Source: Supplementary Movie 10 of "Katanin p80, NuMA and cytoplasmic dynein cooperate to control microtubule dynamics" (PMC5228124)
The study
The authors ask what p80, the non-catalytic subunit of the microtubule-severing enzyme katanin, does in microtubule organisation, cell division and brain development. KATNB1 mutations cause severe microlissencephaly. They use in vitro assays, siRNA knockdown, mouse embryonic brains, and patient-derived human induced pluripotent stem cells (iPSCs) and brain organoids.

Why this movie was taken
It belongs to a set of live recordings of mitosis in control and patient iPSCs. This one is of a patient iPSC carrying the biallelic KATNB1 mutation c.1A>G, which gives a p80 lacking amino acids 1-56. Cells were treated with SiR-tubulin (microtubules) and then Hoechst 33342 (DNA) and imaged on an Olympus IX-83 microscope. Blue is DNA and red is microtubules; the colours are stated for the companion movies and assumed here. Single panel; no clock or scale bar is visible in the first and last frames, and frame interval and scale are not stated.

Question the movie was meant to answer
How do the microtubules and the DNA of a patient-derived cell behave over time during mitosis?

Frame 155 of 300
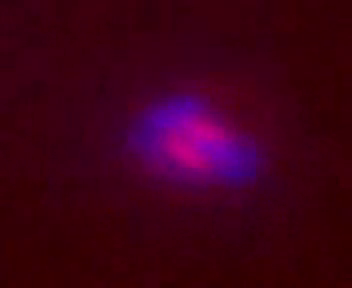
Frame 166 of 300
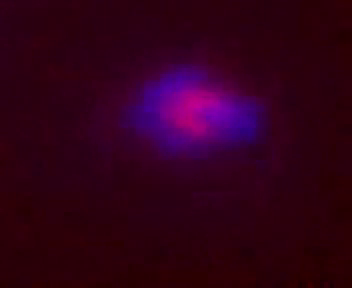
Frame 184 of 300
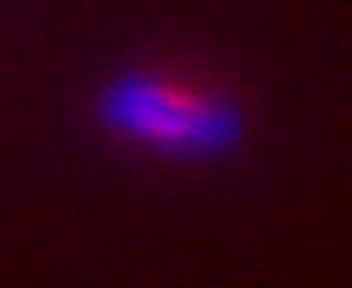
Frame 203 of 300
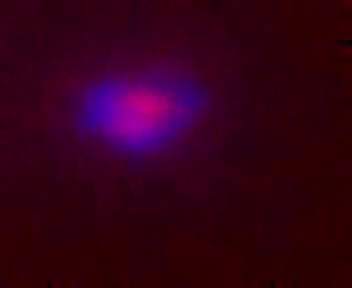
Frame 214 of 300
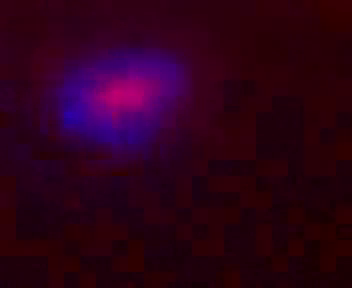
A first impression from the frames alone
An edge-on plate with close poles is a natural test against tilting, and one pole stands clear while the other is buried in DNA. Seen: the chromosomes return to a narrow band, yet the poles are only about a third of their first distance apart. One pole is compact and clear of the band; the weaker one overlaps the Hoechst signal on the other side. Inference: the short spindle is real, and the plate no longer sits midway between equal half-spindles. One half-spindle may have shortened more, or one pole may have entered the plate. A slight residual tilt or unequal focus could also make this asymmetry. Only one recorded image supports it.

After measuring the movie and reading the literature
Collapsing spindle briefly seen side-on, looking lopsided
As one patient cell's division spindle shrinks, a single recorded picture shows the chromosomes edge-on with the two poles already close together and unequally placed; the shrinkage looks real and is already reported, but the lopsidedness rests on that one blurred picture.

What cannot be tested comes first: there is no z-stack, no centrosome or kinetochore marker, no second collapsing cell and no control movie with visible tubulin. The asymmetry claim rests on 1 recorded image, of about 31, in 1 cell.

The movie follows a patient-derived stem cell whose two spindle poles draw together until a single red focus sits inside a ring of chromosomes. The first reader picked a late, edge-on moment, arguing that the short spindle is real and that one pole stands clear while the other is buried in DNA.

Frames 176-184 are one held picture. In it the DNA band narrows to 51 px, against 76-77 px before and after, at every threshold tried. The poles are 27-36 px apart depending on method, against 92 px at the start. If the plate is a full disc, only 5-18 degrees of tilt is allowed; with a much shallower plate, up to 33 degrees, giving at most 43 px, still under half the start. Earlier narrow bands also show shortening, more weakly: 43-65 px after correction in image 7. So real shortening is well supported for this cell, under a plate model.

The asymmetry is visible but weaker than described. The upper maximum is compact and lies at the shoulder of the DNA, just inside its half-maximum edge; the lower one is broad and sits at 0.97 of local Hoechst peak. Distances are 20 and 14 px from the DNA centroid but 19-20 and 7-8 px from a local midline, because the plate is bent. By the latter the index is +0.44 to +0.50. In favour of a real effect, this exceeds every other resolved image tested: up to 0.31 in size here, 0.19 in movie 8 and 0.10 in movie 9. Against it, the image just before leans the other way (-0.31), the next is unresolved, and the dividing cell of movie 8 reaches larger absolute offsets, 19 px.

Unequal focus, slight tilt and plate bending in a blurred, compressed recording are the likelier cause (inference; not tested). The band going wide, narrow, wide suggests rocking, so some late closeness is view angle (inference).

The paper reports the collapse and shows stills from it, none resembling this moment; I found no half-spindle measurement. Broad half-spindle ratios are known in metaphase and collapse is known after Eg5 inhibition. Only a one-image hint remains new, so interest is low.

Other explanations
1. Truly unequal half-spindles, or one pole entering the plate: about 25 %. For: index +0.44 to +0.50, stable over held frames and four strip widths, larger than any other measured. Against: held frames are one exposure; image 18 leans the other way (-0.31); no progressive trend; pole identity across the 28 px jump is inferred; difference falls to 6 px by another method.
2. All shortening is tilt: about 5 %. Against: image 19 stays at or below 43 px under the weakest plate assumption tried. For: a thin bar-like plate tilted about its long axis would escape this test; and the final rosette (about 126x93 px) could partly be an end-on view, so the movie alone does not prove full fusion. The fixed cell with two adjacent centrosomes (Fig. S3b) supports fusion but is another cell.
3. Fixed red/blue channel offset as sole cause: about 5 %. Midpoint offsets are within about 4 px in other resolved images and 6-8 px in image 19, mainly along the plate. Movement between exposures would need roughly 7 px while the cell moves 28 px in a whole interval; unlikely, though the delay is not stated.
4. Ordinary plate oscillation: not excluded. Movie 8 reaches 19 px offset, and published metaphase half-spindle ratios are broad. Its ratio is smaller because its spindle is longer.

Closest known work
Nearest: PMC5228124 (source, opened in passages): same cell, same collapse; what is left is only the unmeasured edge-on moment and its possible asymmetry in one image.
PMC4536468 (opened in passages): 3D tracking in HeLa cells gives broad half-spindle ratios in metaphase, later centred, and unequal centriole number offsets the plate. Same quantity, but spindles not in collapse and proper 3D markers.
PMC9393730 (opened in passages): Eg5 inhibition at metaphase collapses 78 % of RPE-1 spindles to monopoles; same kind of collapse, different cause; no half-spindle asymmetry in the passages read.
PMC8655040 (opened in passages): 300 nM colchicine collapses 5 of 20 spindles; different cause.
PMC2686716 (opened in passages): NuMA depletion gives spindle pole defects and unaligned chromosomes.
PMC5405935 (opened in passages): Kif15/KBP and bipolarity; no matching asymmetry in the passages read.

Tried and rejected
Two-Gaussian fit with a broad halo: stable for images 1-10 and usable for 19, unreliable once poles merge (the first run, a check, returned nothing). Fixed channel offset and cell movement as sole causes: not supported. Threshold artefact for the narrow band: rejected at four thresholds. Better overall focus as the cause of the narrow band: normalised edge steepness is not raised (0.033 DNA, 0.036 red), though this does not test each pole separately. My own earlier tilt bound (5-17 degrees, at most 4 % effect) assumed a full disc; relaxing it widens the limit to 33 degrees and 43 px. Positive control for the distance method: symmetric early poles give an index near zero. Searches for a pole entering the plate during loss of bipolarity found no direct match among the titles and openings returned.

